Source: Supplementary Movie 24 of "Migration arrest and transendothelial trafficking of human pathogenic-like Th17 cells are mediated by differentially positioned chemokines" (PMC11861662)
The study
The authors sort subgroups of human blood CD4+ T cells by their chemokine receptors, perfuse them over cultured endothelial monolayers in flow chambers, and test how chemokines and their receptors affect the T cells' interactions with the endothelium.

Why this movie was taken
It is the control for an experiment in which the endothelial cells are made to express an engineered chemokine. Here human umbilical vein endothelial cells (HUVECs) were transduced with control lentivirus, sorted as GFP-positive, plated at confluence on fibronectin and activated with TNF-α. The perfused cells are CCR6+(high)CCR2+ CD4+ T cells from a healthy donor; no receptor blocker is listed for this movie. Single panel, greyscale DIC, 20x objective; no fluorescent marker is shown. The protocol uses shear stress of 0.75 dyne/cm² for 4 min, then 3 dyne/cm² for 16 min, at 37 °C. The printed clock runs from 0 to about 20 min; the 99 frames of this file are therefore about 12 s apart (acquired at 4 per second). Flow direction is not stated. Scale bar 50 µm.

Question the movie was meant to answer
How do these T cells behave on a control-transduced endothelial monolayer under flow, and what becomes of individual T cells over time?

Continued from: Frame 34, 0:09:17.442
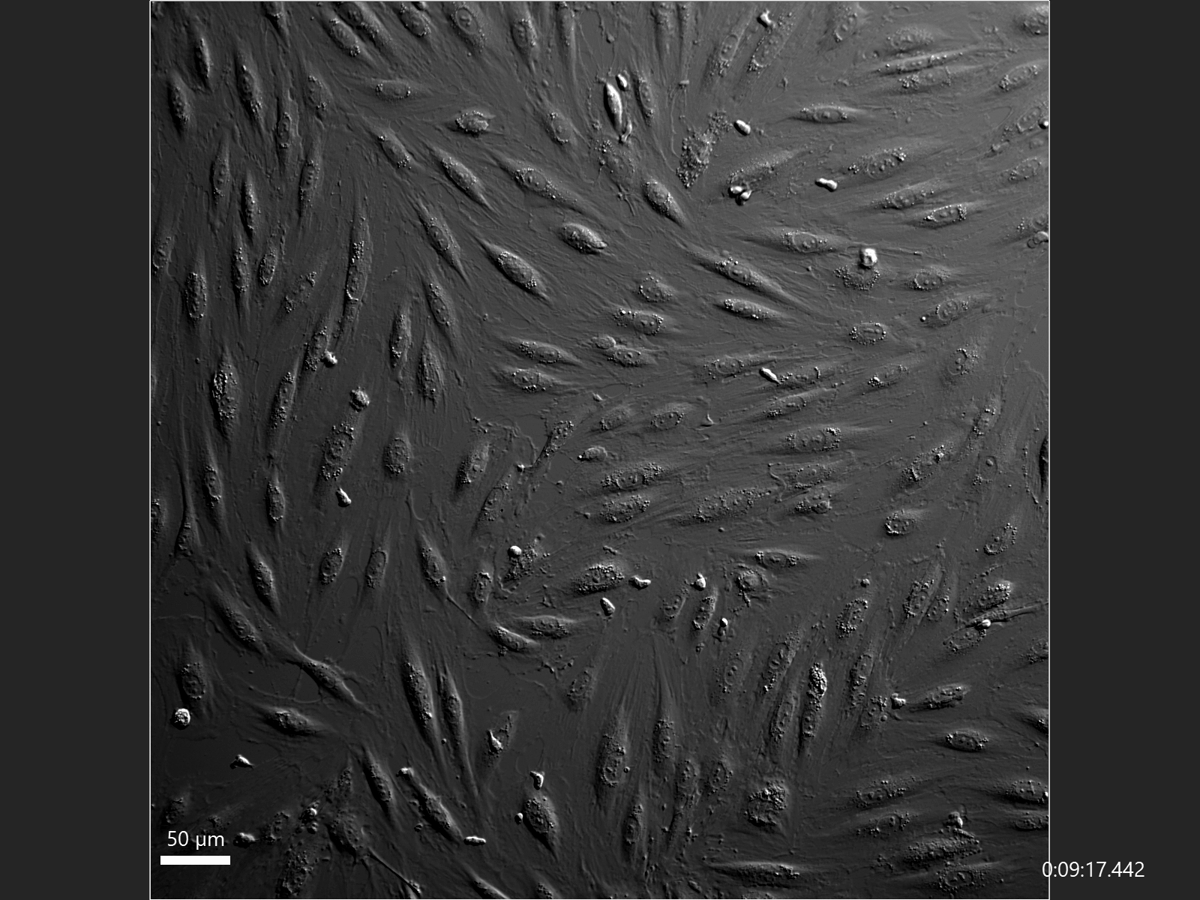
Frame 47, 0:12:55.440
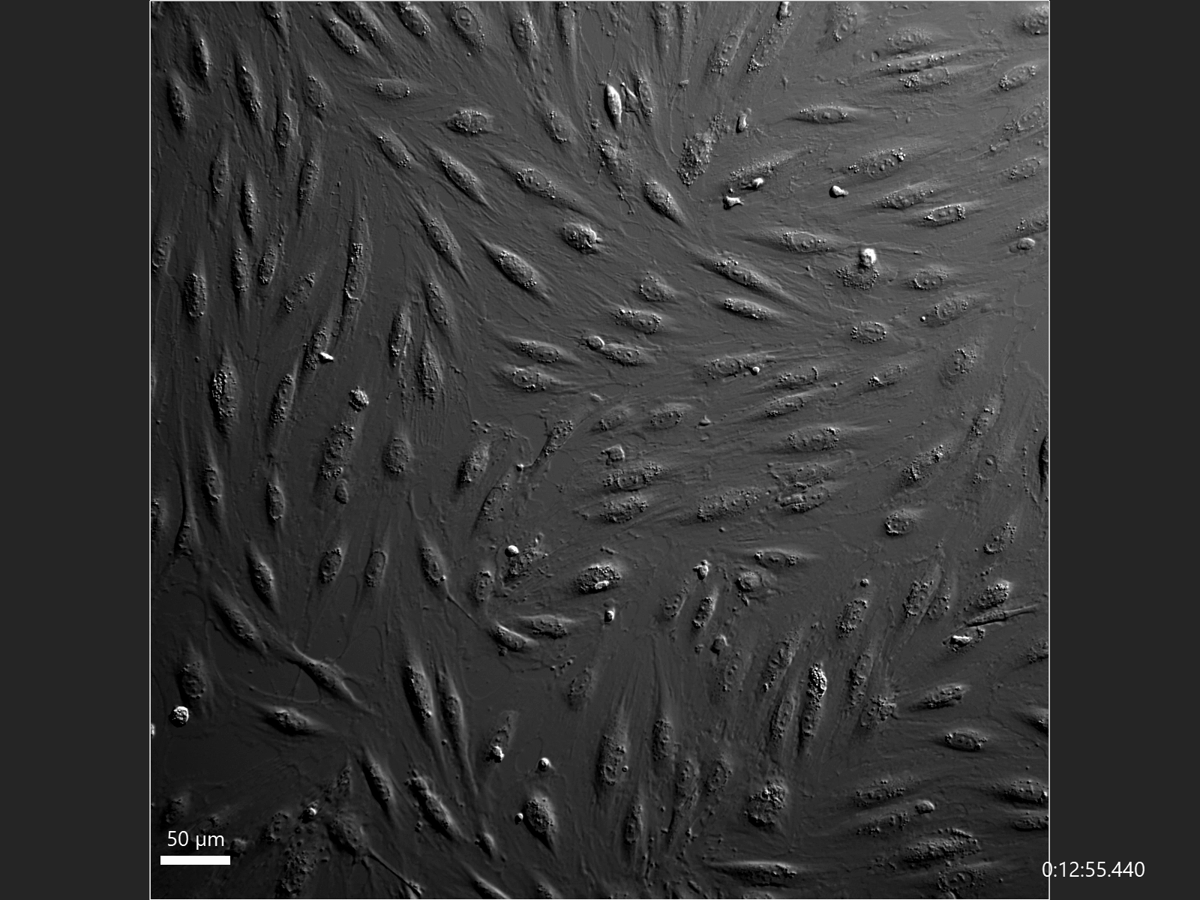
Transendothelial migration now looks like the main fate of the arrested T cells. Bright cells on the monolayer fall by roughly half, and several flatten where they stood rather than vanishing. The clearest is the right-hand-swirl cell. It crawls about 17 µm farther to an endothelial nucleus, keeps its long, bright rod shape until 12:02, then shortens from its leading end, so that only a small, round bright end remains at 12:38 and 12:55, with faint, uneven relief ahead of it. This fits a leading edge passing under the HUVEC with the uropod still to follow, probably through a nearby junction, though the junctions cannot be seen.

A cell in the lower centre dims from about 9:50 and persists as a smooth, flat body. A different flat body, among the central nuclei, changes outline and advances about 15 µm, so flattened cells can remain alive and motile, presumably beneath the endothelium.

Not every change is crossing. One T cell narrows to a bright strip as it climbs onto a large granular nucleus from 11:12, yet it is still bright over that nucleus at 12:55, so it remains on top. Another at lower left disappears after 10:23 without a clear flat successor and may have detached. Meanwhile, some upper-right cells still crawl on top, and the old patch cell stays round. Almost no new cells arrest, with none seen passing.

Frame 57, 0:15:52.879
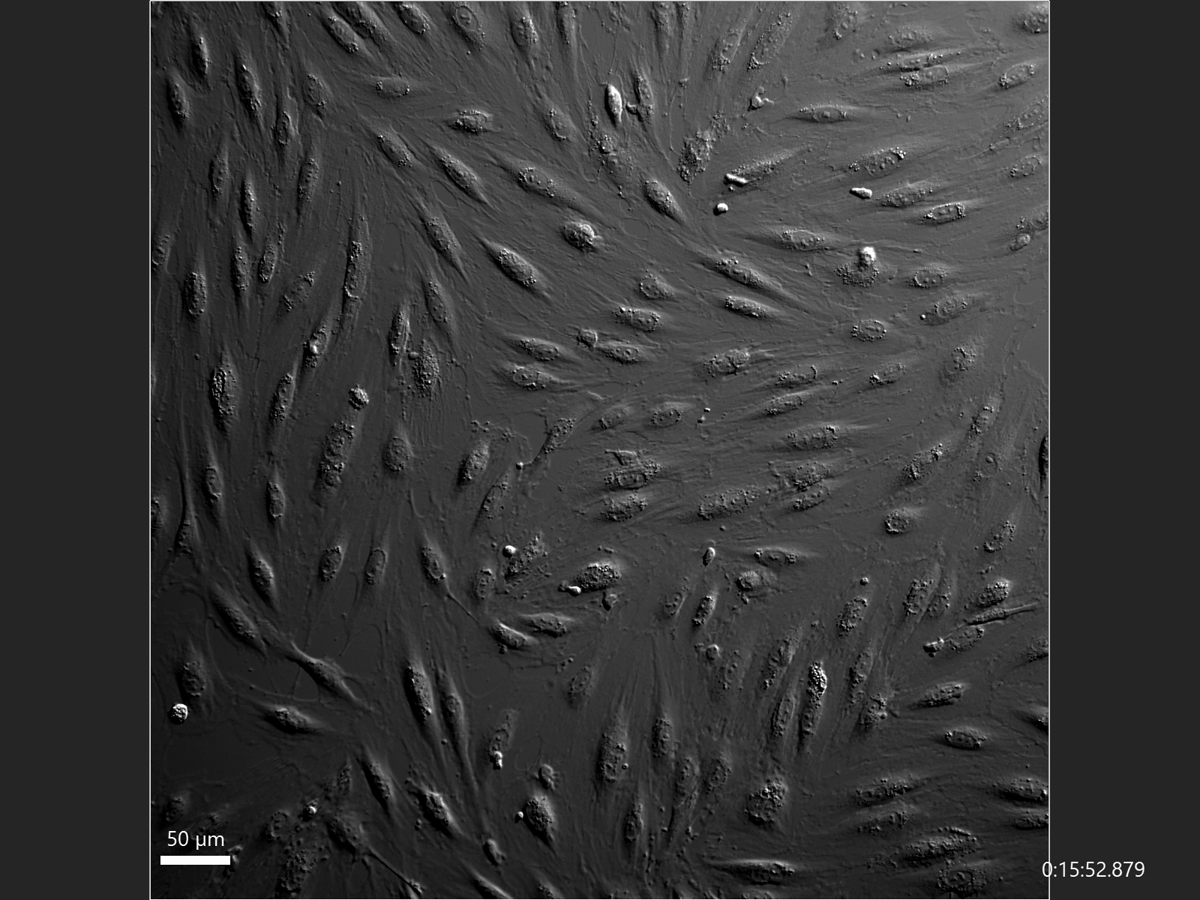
The remaining arrested T cells continue to cross probably one at a time, long after high flow began. The right-hand-swirl cell loses its last bright end by 13:13, and a broad, flat body lies beside the same nucleus by 13:48, completing the sequence expected as the uropod follows beneath the HUVEC. A cell below the large granular nucleus is still bright at 13:30, stretches by 13:48 and is a low, smooth body in almost the same place by 14:24. Another, near a lower endothelial nucleus, loses its relief more gradually and ends as a flat body about 10 µm away. All keep a visible successor, which favours diapedesis over shedding.

Flattening on top also occurs, however. One upper-right cell turns low and rough by 14:06, then regains some bright relief about 19 µm away by 15:35. Flattened T cells that have not crossed are known to show such uneven contrast and to brighten again (PMC9254146). The cell on the granular nucleus stays bright throughout and crawls off its far side.

Crossing is not synchronous. Two upper-right cells stay bright, elongate and crawl about 15–17 µm in opposite directions, while a neighbour rounds up and moves about 10 µm. Perhaps they have not found a permissive junction or a strong enough local signal. The old patch cell remains round, and capture is still negligible.

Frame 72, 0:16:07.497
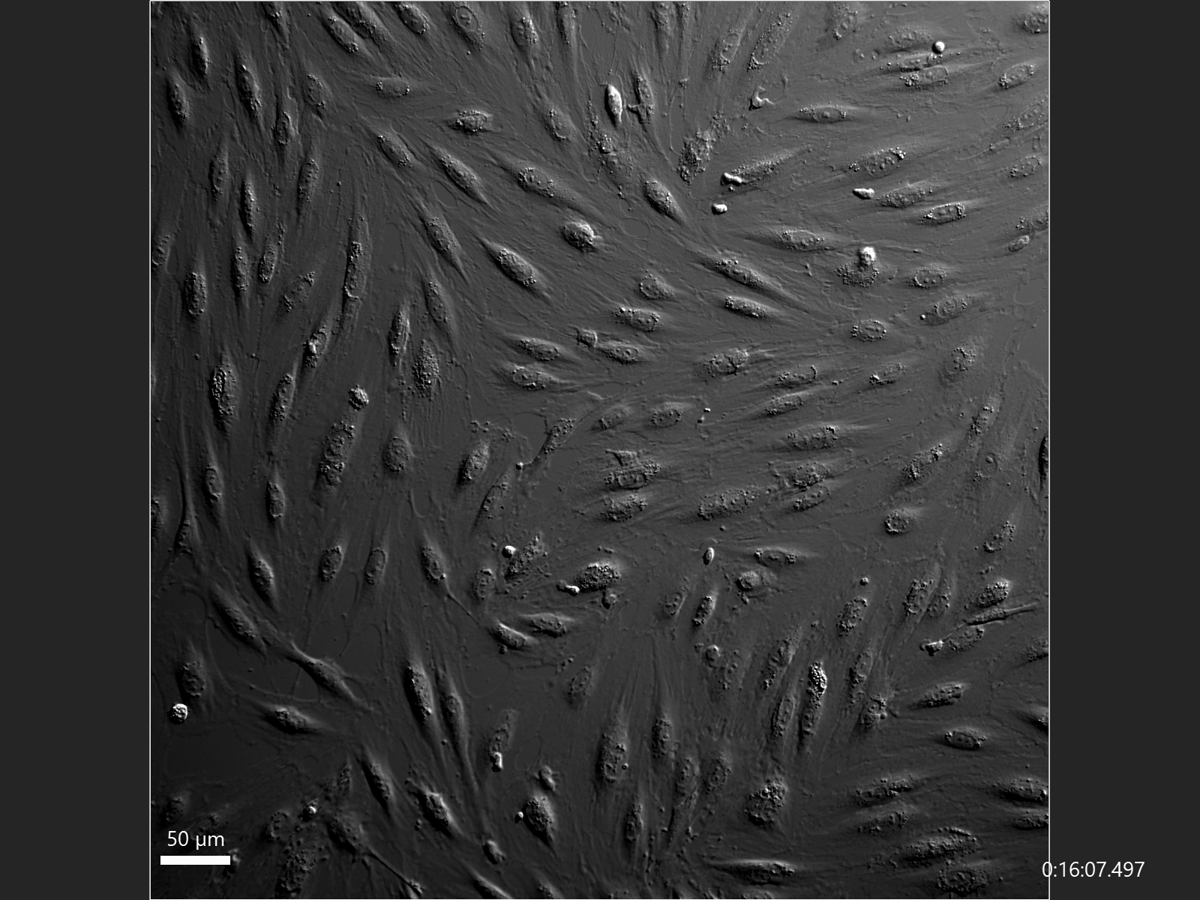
The T cells still on top of the endothelium keep remodelling their shape, so arrest at high shear remains an active state. In the upper-right group, the cell that had rounded up stretches slightly within 15 s and barely shifts. Its rounding therefore looks like a pause in polarised crawling rather than the start of detachment, probably as actin-driven protrusion resumes on integrin anchors. Its two elongated neighbours also change outline but move only about 2–3 µm.

Beside the large granular nucleus below centre, the T cell that has just crawled over it keeps a bright rear against the nucleus and a dimmer, ruffled front pointing away. It is polarised to leave and still on top, so passing directly over an endothelial nucleus has not led it across.

One sharp, round cell has just appeared near the upper-right margin, absent 4–5 s earlier. It could be a rare late tether or a cell merely passing close to the surface. The old patch cell remains round, and no new crossing is evident.

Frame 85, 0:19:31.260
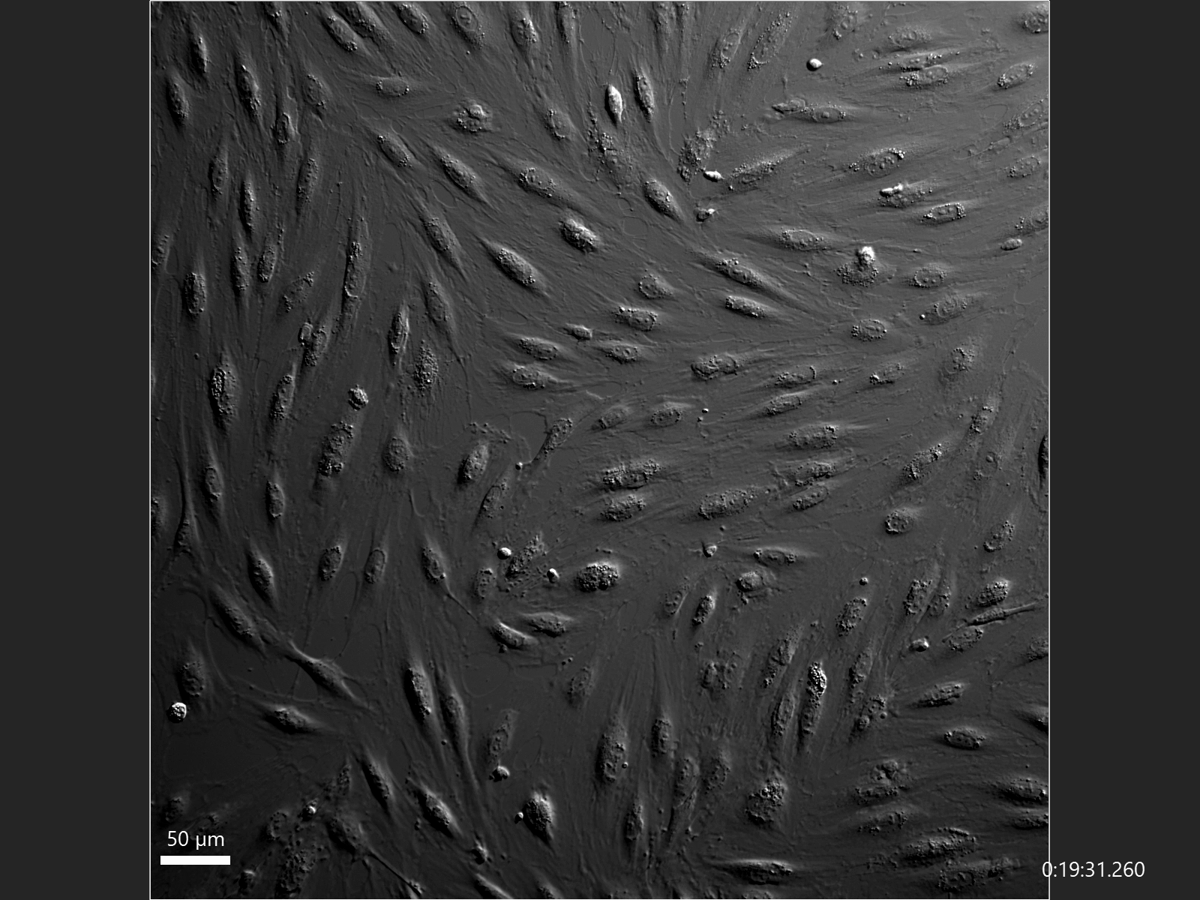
Crossing continues to the end of the run, while the late arrival shows that the endothelium can still capture a T cell at high shear. That round cell travels about 60 µm in the first 31 s, about 14 µm in the next 31 s, and then only creeps. Such braking fits rolling that gives way to integrin arrest, presumably triggered by native chemokines. Its path runs in the direction in which T cells roll in companion movies, so it probably marks the flow. The upper-right crawler that covers about 19 µm the opposite way is then moving upstream, as known for CD4+ T cells using LFA-1 on ICAM-1 (PMC6527389).

The clearest new crossing lies beside a left-hand nucleus. A low, smooth lobe appears at the T cell's edge at 18:44 and grows as the bright part shrinks, until a flat body with only a trace of bright edge remains at 19:31, as expected if the cell is drawn under the HUVEC within about 45 s. The upper-right cell that had flattened and brightened again now flattens a second time and ends beside a nucleus about 23 µm away. Flat bodies next to the large granular nucleus and a lower nucleus merge from view, as expected of subendothelial migration.

Not all commit: the T cell leaving the large granular nucleus moves about 18 µm away and rounds up, a central cell shrinks but keeps a bright rim, and the old patch cell stays round.

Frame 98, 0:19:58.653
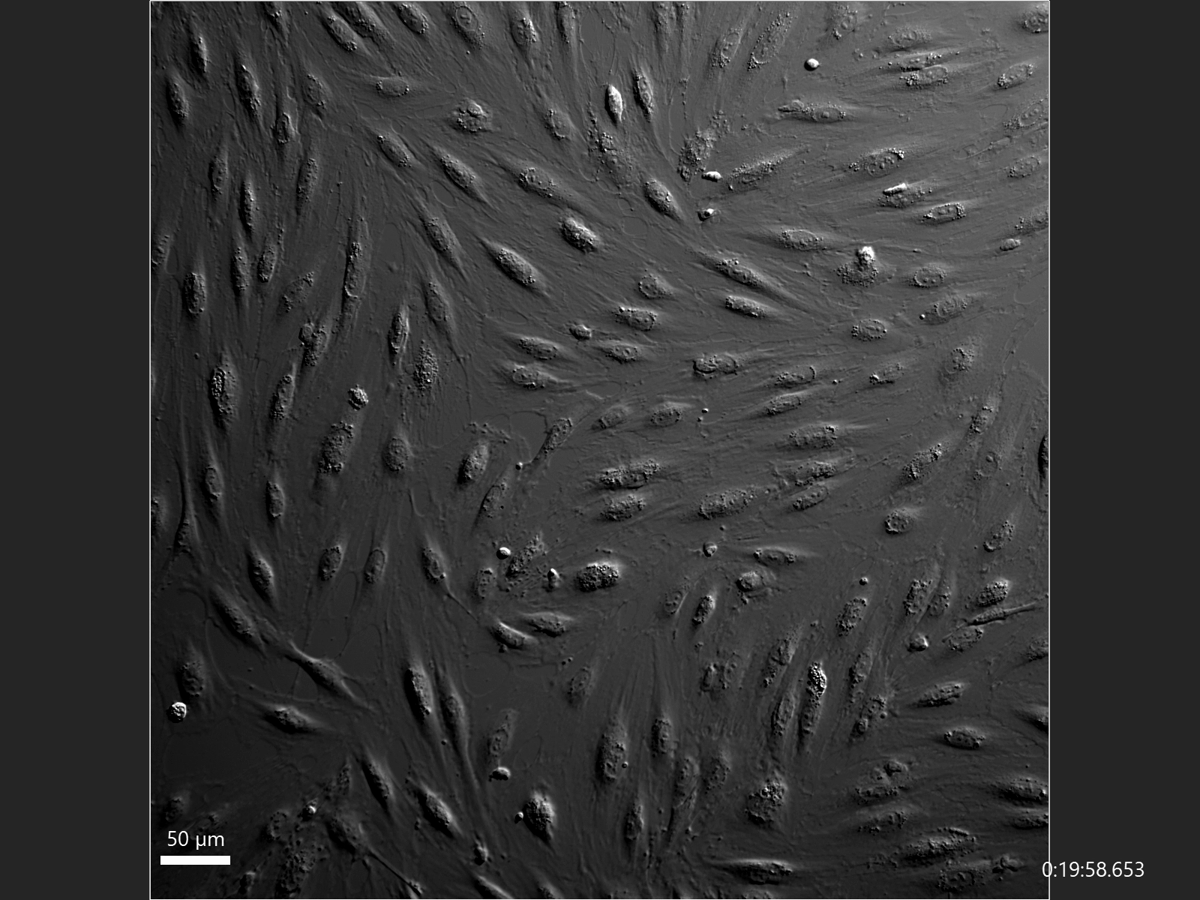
The surviving T cells end the run firmly held but still shape-changing, so control endothelium supports arrest and polarisation under sustained high shear. The late arrival shifts only about 2 µm in 27 s, so its rolling has effectively become arrest. It is still round, consistent with the lag between arrest and crawling seen in other cells.

The T cell that pulled away from the large granular nucleus stretches again almost on the spot, so its rounding was a pause rather than loss of adhesion. An upper-right neighbour draws out into a straight rod, while the old patch cell stays compact.

Flat bodies beside an upper-right nucleus and a left-hand nucleus blend into those nuclei's outlines, as expected if living T cells slide beneath the HUVECs, although DIC cannot show depth. No bright cell clearly begins crossing or detaches. Overall, early contacts are mostly lost, while many firmly arrested cells crawl and probably transmigrate using cues the activated endothelium supplies itself; without receptor blockade, those cues remain unidentified.

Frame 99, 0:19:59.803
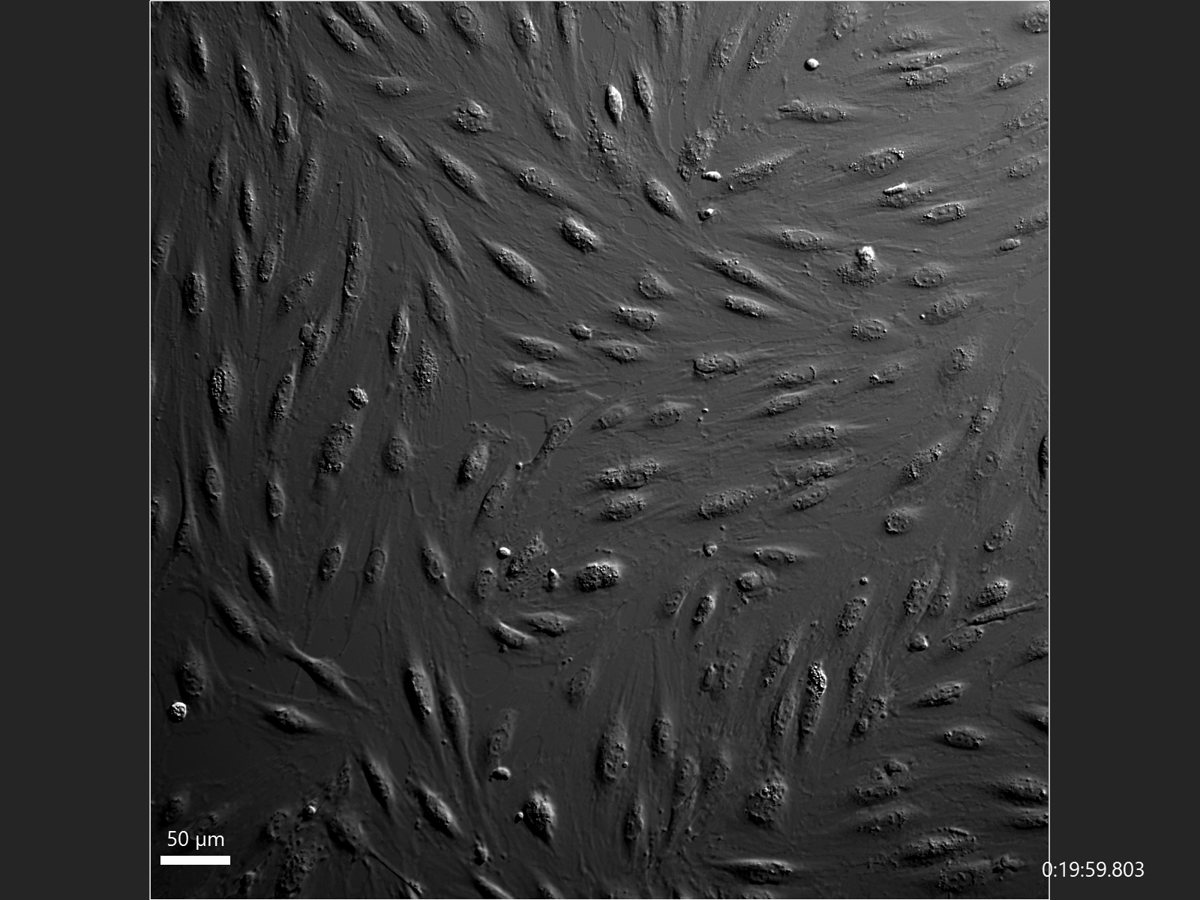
The T cells and endothelium do not visibly change over this last 1.15 s, and that stillness helps separate firm arrest from rolling. A cell rolling at the roughly 2.3 µm/s that the late arrival averaged during its first 16 s would have moved about 2.6 µm, yet the late arrival, the elongated upper-right cells and the old patch cell all keep their places. They are therefore held against the scheduled 3 dyne/cm² on this time scale, most likely by integrins, although flow itself cannot be seen here.

The interval says nothing about whether they are still crawling: at the 6–9 µm/min measured earlier, a T cell would advance only 0.1–0.2 µm, too little to resolve. It likewise cannot show progress in crossing. The run thus ends with a few T cells still on top of the endothelium, their eventual fate unresolved.

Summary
TNF-α-activated HUVECs present the adhesion molecules and, presumably, native chemokines that turn passing T cells into adherent, crawling ones. Between 0:17 and 1:40 most contacts were brief, as expected of selectin or VCAM-1 tethers, while a few cells held. By 3:54 about two dozen more were bound, probably through activated integrins. Cells already held for at least 17 s survived the scheduled shear increase at 4 min; those lost across it had only just appeared. By 5:37–9:17 the arrested cells elongated and crawled in differing directions at roughly 5–9 µm/min. From about 7:20 onward, individual T cells lost their bright relief against the endothelium. Many left smooth, flat bodies, some still moving, as expected beneath the HUVECs. This happened one cell at a time until the end. Passing cells vanished from 4:11 and capture became rare, probably because T-cell perfusion had ended, although a cell arriving at 16:07 slowed and held. At 19:59 about ten T cells remained on top, round or elongated, while the endothelial layer had kept its overall arrangement.

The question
The movie partly answers it. Control endothelium supports the whole sequence through arrest and crawling, and probably transmigration, without an engineered chemokine. Turnover is clearest from 0:50 to 1:40, accumulation at 3:54, resistance to higher shear at 4:11, crawling from 5:37 to 9:17 and probable crossing from 7:21 to 19:31, especially the rod-shaped cell that shrinks to a bright end and leaves a flat body between 12:02 and 13:48. Individual fates differ: early release, persistent round arrest, crawling on top, even over an endothelial nucleus, or flattening with probable crossing. DIC cannot prove depth, one flattened cell brightened again, coarse sampling blurs rolling with detachment and recapture, and some disappearances may be shedding. TNF-α-treated HUVECs are known to raise CCL2, CCL5 and CCL20 messages (PMC5869018), which makes these candidate cues. Without the engineered-chemokine and receptor-blocked comparisons, this control cannot show which chemokine or receptor acts, or whether extra chemokine changes these outcomes.

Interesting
First, the old patch T cell stays roundish and creeps only about 15 µm in 20 min while others crawl. Arrest may be separable from polarisation, through weak chemokine signalling or poor cell viability. I am confident of the behaviour, not the cause; viability dye and calcium or F-actin imaging would test it.

Second, an upper-right T cell crawls about 80 µm opposite to the late arrival's path between 4:45 and 19:31. This is probably upstream migration, since cells in companion movies roll the late arrival's way, but other T cells crawl in both directions, so no population bias is evident. On HUVECs, CD4+ T cells are known to start upstream and then become more random, and LFA-1 blockade abolishes the upstream phase (PMC6527389). My confidence is moderate; record and reverse the flow, and compare LFA-1 with α4β1 blockade.

Third, probable crossing starts minutes apart, and flattened T cells repeatedly come to lie beside endothelial nuclei. Permissive junctions may be sparse, and raised nuclei may guide or confine cells below. I am fairly sure of the asynchrony, but the nuclear association is tentative, since nuclei provide the main visible landmarks. Confocal imaging with labelled VE-cadherin, nuclei and T cells, compared with randomised positions, would test both ideas.

